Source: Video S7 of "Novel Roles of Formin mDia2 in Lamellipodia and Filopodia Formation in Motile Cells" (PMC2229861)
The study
Formins are proteins that start unbranched actin filaments and stay on their growing ends. The authors remove or over-activate the formin mDia2 in cultured cells and examine the cell edge by light and electron microscopy. Cells of this type normally make lamellipodia (flat, sheet-like protrusions) and filopodia (thin, finger-like ones).

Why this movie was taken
To record the recent history of one live cell that was then detergent-extracted and prepared for electron microscopy, so that its actin filaments could be compared with what had just happened there. The cell is a mouse melanoma B16F1 cell expressing GFP-ΔGBD-mDia2, a constitutively active mDia2 lacking its GTPase-binding domain and part of its inhibitory domain. Top panel: GFP fluorescence (white), showing where the mutant protein is; actin itself is not labelled. Bottom panel: phase contrast of the same field (shown in cyan tones) with GFP overlaid in red. The printed clock is minutes:seconds, 00:00 to 01:30; 10 frames, so about 10 s apart. No scale bar in the frames.

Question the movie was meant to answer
Where is the active mDia2 in the cell, and how do its distribution and the shape of the cell edge change over time?

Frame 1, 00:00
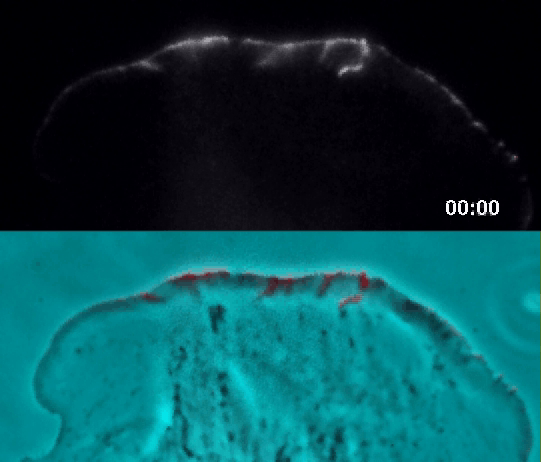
The melanoma cell is holding active mDia2 at the very rim of a broad, spread lamellipodium, where actin filaments normally grow against the membrane. In cells generally, the formin's FH2 dimer rides a filament's barbed end and adds subunits, with FH1 supplying profilin-actin, while Arp2/3 complex builds branched networks. Wild-type mDia2 stays folded and inactive until a Rho-family GTPase opens it. This mutant lacks the GTPase-binding domain and part of the inhibitory domain, so the cell cannot shut it off normally, and the movie asks where it goes and how the edge behaves.

GFP-ΔGBD-mDia2 forms a thin line along the front, strongest over the central part and weak on one flank, with very little in the cell interior. This fits formin concentrated at membrane-proximal barbed ends, although membrane binding alone could contribute and actin is unlabelled. On the other flank the line breaks into dots, possibly clustered formin at tips of small bundles or filopodia; no long filopodia are evident. Several mDia2-rich streaks, and one hook, run inward from the front over phase-dense margin. These are probably ruffles, where the protruding edge has folded up or back carrying its formin. One frame cannot show whether the edge is advancing.

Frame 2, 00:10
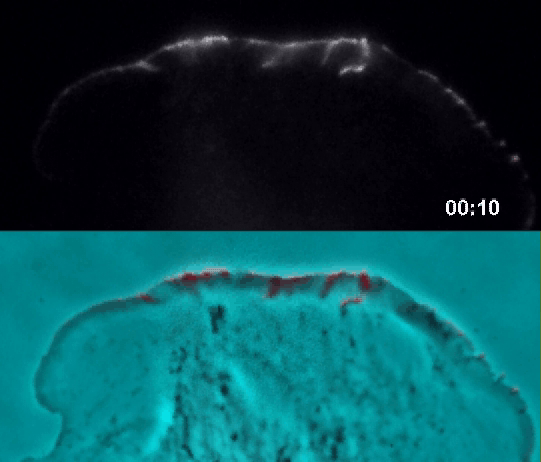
The cell keeps active mDia2 at its rim while the central front barely moves, so that part of the edge is close to steady over these 10 s; the shoulder and dotted flank are already creeping outward. The central line of formin stays in place and, with little signal behind most of it, does not appear to be drifting rearward with the actin network. In B16F1 lamellipodia generally, actin flows back from the edge, so formin must either stay on barbed ends that keep elongating against the membrane or be replaced there as fast as it leaves. A 10 s interval cannot separate these.

On the dotted flank, the same mDia2 puncta persist. Those nearest the shoulder have moved outward by up to about 1% of the visible cell width, those farther along by less. Several cap short, phase-dense spikes, which strengthens the reading of formin clustered at tips of small bundles, probably microspikes or nascent filopodia. The inward streaks and the hook also persist with only slight reshaping, so if they are ruffles, these folds are slow ones. The phase-dense band on this flank has changed shape somewhat, suggesting the margin's thickness is still being remodelled.

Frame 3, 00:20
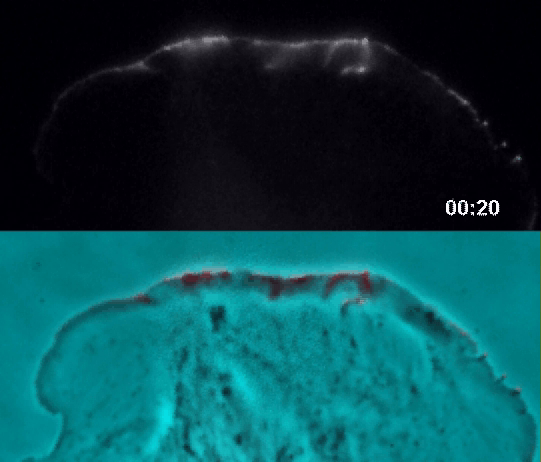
The cell is now pushing its shoulder and dotted flank outward while the central front holds its position. The shoulder, the smooth stretch between front and spikes, has advanced by about 0.6% of the visible cell width in 10 s although its mDia2 line is thin and faint. On the flank the mDia2 puncta have each moved a little outward with the edge, and several still cap short spikes that project just past the membrane line. Formin that travels with an advancing tip is what one expects if it stays on elongating barbed ends gathered in a small bundle, although clusters held by the membrane would be carried forward too.

The central rim carries much more mDia2, apart from one persistent weak stretch, yet does not advance, so the amount of active formin at the edge does not by itself set protrusion here. Polymerisation there may be balanced by rearward actin flow, or the margin may be lifting into ruffles. The streaks and hook remain in place; they look softer, but the whole fluorescence image is slightly blurred, so this need not mean formin is leaving.

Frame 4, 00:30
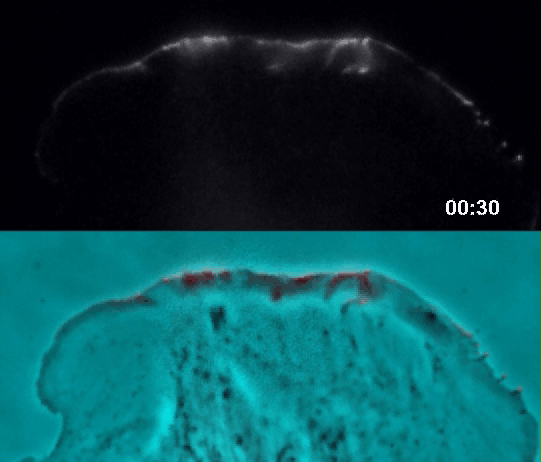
The cell is protruding mainly at its shoulder, which has gained another 0.6% or so of the visible cell width in 10 s, while the central front scarcely moves. Active mDia2 is being reorganised at the same time. On the dotted flank, the stretch nearest the central front now carries a smoother, more continuous mDia2 line. Uneven formin clusters there have probably merged or been filled in as the sheet between them extended, though a small focus change could contribute. Farther along, the puncta still cap their short spikes but have barely moved, so outward creep has nearly paused and the spikes are not lengthening into filopodia.

In the central front, the middle inward streak has weakened near the rim while its inner end remains as a phase-dense, mDia2-containing spot. A fold flattening from its outer side would produce this, as would formin carried inward while the rim is resupplied. The neighbouring hook persists though dimmer, and the central edge nearly holds its place, again showing that abundant active formin need not mean advance.

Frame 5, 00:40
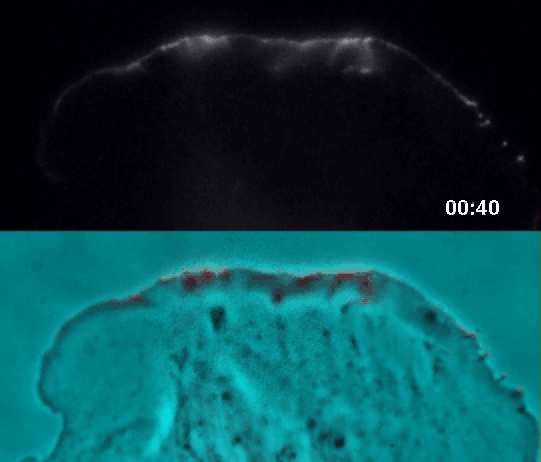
The cell is extending its shoulder and the central front is now starting to advance as well, by roughly 0.3% of the visible cell width in 10 s, with active mDia2 staying on the moving rim. The shoulder, faint before, carries a thin, nearly unbroken mDia2 line that ends where the puncta begin. Formin has probably been recruited to, or kept on, more barbed ends along this smooth sheet, though a small focus change could also even out the line. The outermost puncta still sit on their short spikes, at most a hair further out, so these bundles persist without becoming filopodia.

Behind that shoulder, the phase-dense patch has paled and shrunk to a rounder spot. It contains little mDia2, so this looks like local thinning or flattening of the margin rather than loss of formin. In the central front, the middle streak stays faint; its inner spot has shifted inward only slightly while the rim outside it moves out, so the gap between them is widening. A fold left behind by the advancing edge would do this without much inward transport. The hook has lost mDia2 signal, perhaps as its fold tilts or flattens, although the fluorescence is again soft.

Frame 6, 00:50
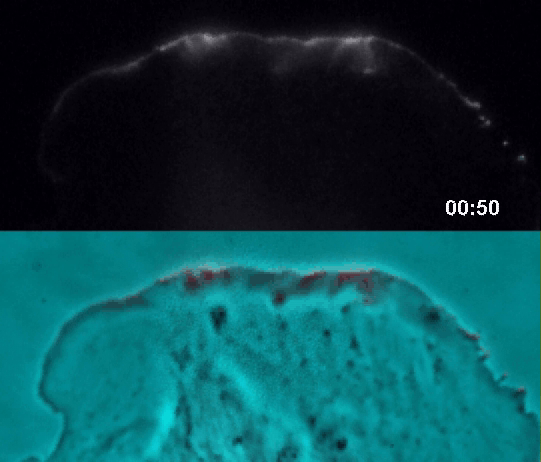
The cell is now carrying its central front forward, by about 0.3–0.5% of the visible cell width in 10 s, with active mDia2 kept at the moving rim; the shoulder advances at a similar rate. Barbed-end growth near the membrane is therefore probably outpacing rearward actin flow here, but actin is unlabelled, and neither growth nor flow can be read from edge position. The weakly labelled stretch of the front moves at least as fast as the brighter stretches, so local formin amount still does not predict advance.

The spot at the inner end of the middle streak has become rounder and more distinct in phase, still containing some mDia2, and lies slightly further inward. This suggests a fold condensing locally and being left behind by the advancing rim. The hook's inner end has faded further, perhaps as that fold relaxes.

On the flank, the smooth mDia2 line still ends at the puncta, and these have not clearly advanced. The margin between two of the spikes has begun to draw in, so they can stand out more without growing. Formin clustering and continued filopodial extension are therefore separable here, at least over tens of seconds.

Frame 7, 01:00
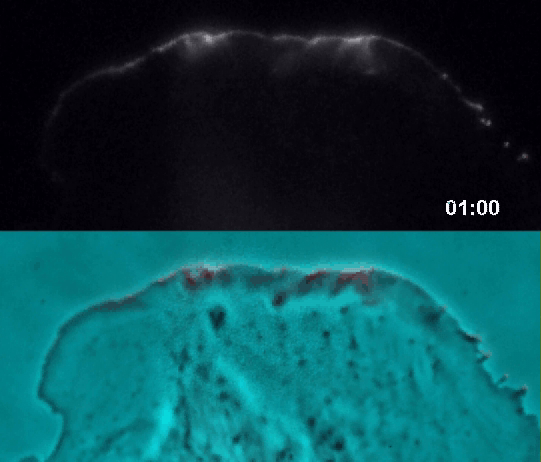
The cell is concentrating active mDia2 at a point on its smooth shoulder while front and shoulder go on advancing. A distinct punctum now stands out there, where the line was only faintly uneven, and the margin bears a tiny bump at the same place. Formin-bearing barbed ends may be converging into a small bundle, as when microspikes arise within lamellipodia in other work, though membrane clustering of formin or a small fold could look similar. The phase-dense patch just behind continues to shrink and pale, but part of it now reaches as a faint arm toward this bump.

Farther along, the outermost spike has edged outward with its mDia2 cap, while its neighbours have hardly moved. The margin between the spikes has drawn inward by about 0.5% of the visible cell width, so they stand out partly because the sheet retracts between them. In the central front, the inner spot and the hook's inner end show less mDia2, whereas the rim outside the spot is slightly stronger. Formin is therefore retained or replenished at the edge better than in these inner folds, although tilting of the folds could also weaken their signal.

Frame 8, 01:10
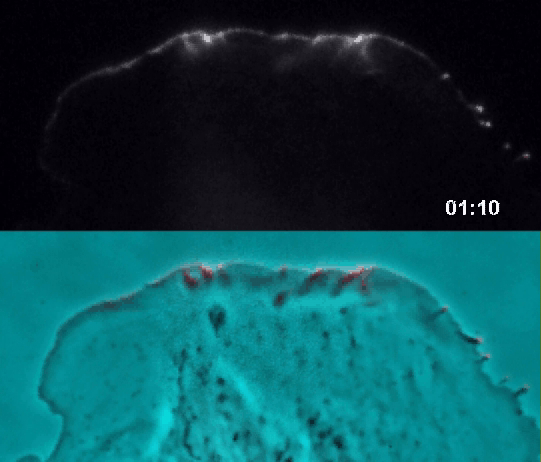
The cell is gathering its flank margin into discrete bundles, each tipped by active mDia2, while the sheet between the spikes draws in. At the shoulder punctum, the diffuse phase-dense wedge has narrowed within 10 s into a thin rod running inward from a brighter formin spot, with its tip just past the edge. This strengthens the reading of filaments converging into a microspike or nascent filopodium, although actin is unlabelled and a sharpening fold could look similar. At the next spike along, the short mDia2 streak beside the tip has collapsed into a compact cap, and the rim between these two tips is dim. Formin-bearing barbed ends have therefore probably slid together along the membrane, though local loss and recruitment would also fit. The spikes have lengthened very little at their tips.

In the central front, mDia2 is also more concentrated at two rim spots where folds meet the edge, and the front continues to creep forward. Focus is sharper here, exaggerating the contrast. The hook's outer limb is crisper but its inner end is fainter still; because sharper focus has not brought it back, defocus alone does not explain its fading. Formin has been lost from that fold, or the fold has flattened.

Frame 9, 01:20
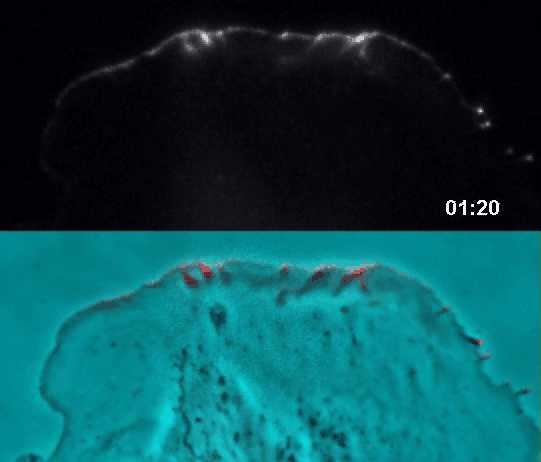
The cell is remodelling the folds behind its front while front and shoulder continue their slow advance. The phase-dense spot at the inner end of the middle streak has stretched and paled within 10 s and now joins the inner end of the neighbouring streak, which fits ruffles merging along a shared ridge. The joined region carries only faint mDia2, whereas formin stays strong where the folds meet the rim. Outside the old spot, rim formin has compacted into a punctum with a short phase-dense rod behind it, so a second small bundle is probably assembling here within the advancing sheet. Active formin is therefore still kept or resupplied mainly at the edge, and fold shape can change without much of it.

On the flank, the shoulder punctum keeps most or all of its mDia2 and its rod persists, now clear of the fading patch but no longer, so this bundle has not become a long filopodium. Toward the next spike only a very faint mDia2 line remains, and it has dimmed further, which supports depletion of formin between tips. The outermost cap has crept slightly outward, while the punctum beside it has begun to move along the margin toward it.

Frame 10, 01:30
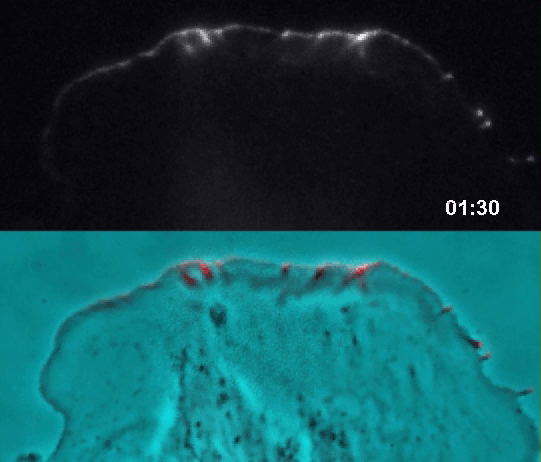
The cell is drawing formin-tipped spikes together along its flank while its front and shoulder still advance, by about 0.3–0.4% of the visible cell width in 10 s. The mDia2 punctum beside the outermost spike has moved further along the margin and now sits at that spike's base, with a faint mDia2 trace joining it to the cap. The next pair of caps has also closed up, their spacing falling by roughly a fifth. Small bundles therefore probably drift laterally and merge, as actin bundles in the lamellipodia of other cells are known to do (PMC7296148), though loss at one site and recruitment at another remains possible. The caps themselves have barely advanced.

The shoulder spike projects a little more distinctly, and the margin beyond it remains almost without mDia2, consistent with formin being cleared between tips. In the central front, the joined inner ridge has paled while formin persists at the rim, including the punctum with its short phase-dense rod.

Over 90 s, active mDia2 has stayed at the rim and spike tips while the front and shoulder moved slowly outward. Only the electron micrographs can show which filaments lie beneath.

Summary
Formins in general elongate unbranched actin filaments from their barbed ends, and this mutant cannot be shut off normally. The cell holds GFP-ΔGBD-mDia2 at the outermost lamellipodial rim throughout, with little inside except along streaks that are probably folds. The shoulder between front and spikes advanced from early on, by 3–4% of the visible cell width over 90 s. The central front was nearly still until about 00:30, then crept forward, gaining 1–2.5% in all, while the opposite flank's tip drew in by about 1%. On the spiked flank, mDia2 caps persisted on short projections while the margin between them retracted. The shoulder's mDia2 line filled in by 00:40–00:50, then a punctum condensed there at 01:00, with a phase-dense rod by 01:10. Caps sharpened, and by 01:30 one punctum had moved to the outermost spike's base. Meanwhile the hook faded steadily, and mDia2 near the front gathered into compact streaks meeting the rim, one of them a punctum with its own short rod by 01:20. Filaments probably bundled at these sites, but actin is unlabelled.

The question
Active mDia2 sits along the lamellipodial rim and at the tips of short spikes, and stays there for 90 s. This is answered clearly by all frames. The pattern changes from a broader line with diffuse folds (00:00, 00:20) to sharper spots, streaks and tip caps (01:10, 01:30); focus varies, but the hook and the line between spikes keep dimming when focus is sharp. The edge advances slowly at the front and shoulder, with spikes becoming more prominent on one flank; no long filopodia form. The movie answers the question about distribution and edge shape for this one cell. It does not show whether mDia2 sits on growing barbed ends, whether it drives the shape changes, or what filaments lie beneath. With one cell and no control, the mutant's effect cannot be judged.

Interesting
1. Along the front and shoulder, the stretches with least mDia2 advanced most (shoulder 3–4%, weakly labelled front about 2.5%, the brightest spot near the former hook about 1% of cell width). The equally dim opposite flank hardly advanced, so low formin is no rule for speed either. Local formin amount may not set protrusion speed, perhaps because Arp2/3 or retrograde flow matters more; folds at the rim may also inflate its brightness. Moderately sure, from one cell. Test: edge kymographs with labelled actin and Arp2/3.

2. Spike tips apparently converge (01:10 to 01:30). Bundles could drift with lateral actin flow and merge; in fibroblasts, lamellipodial flow is reported to be the main cause of sideways bundle movement (PMC7296148). Moderately sure of the displacement, less of the mechanism. Test: faster imaging with single-molecule or photoactivated mDia2, separating sliding from loss and recruitment.

3. The margin between outer spikes retracts, mostly from 00:40 to 01:10, and is concave and mDia2-poor by 01:30, so spikes stand out partly because the sheet falls back. Clustering may deplete formin between tips. Fairly sure of the retraction, less of its cause. Test: track tips and intervening edge separately, with fascin and actin labels, and with fascin depleted.

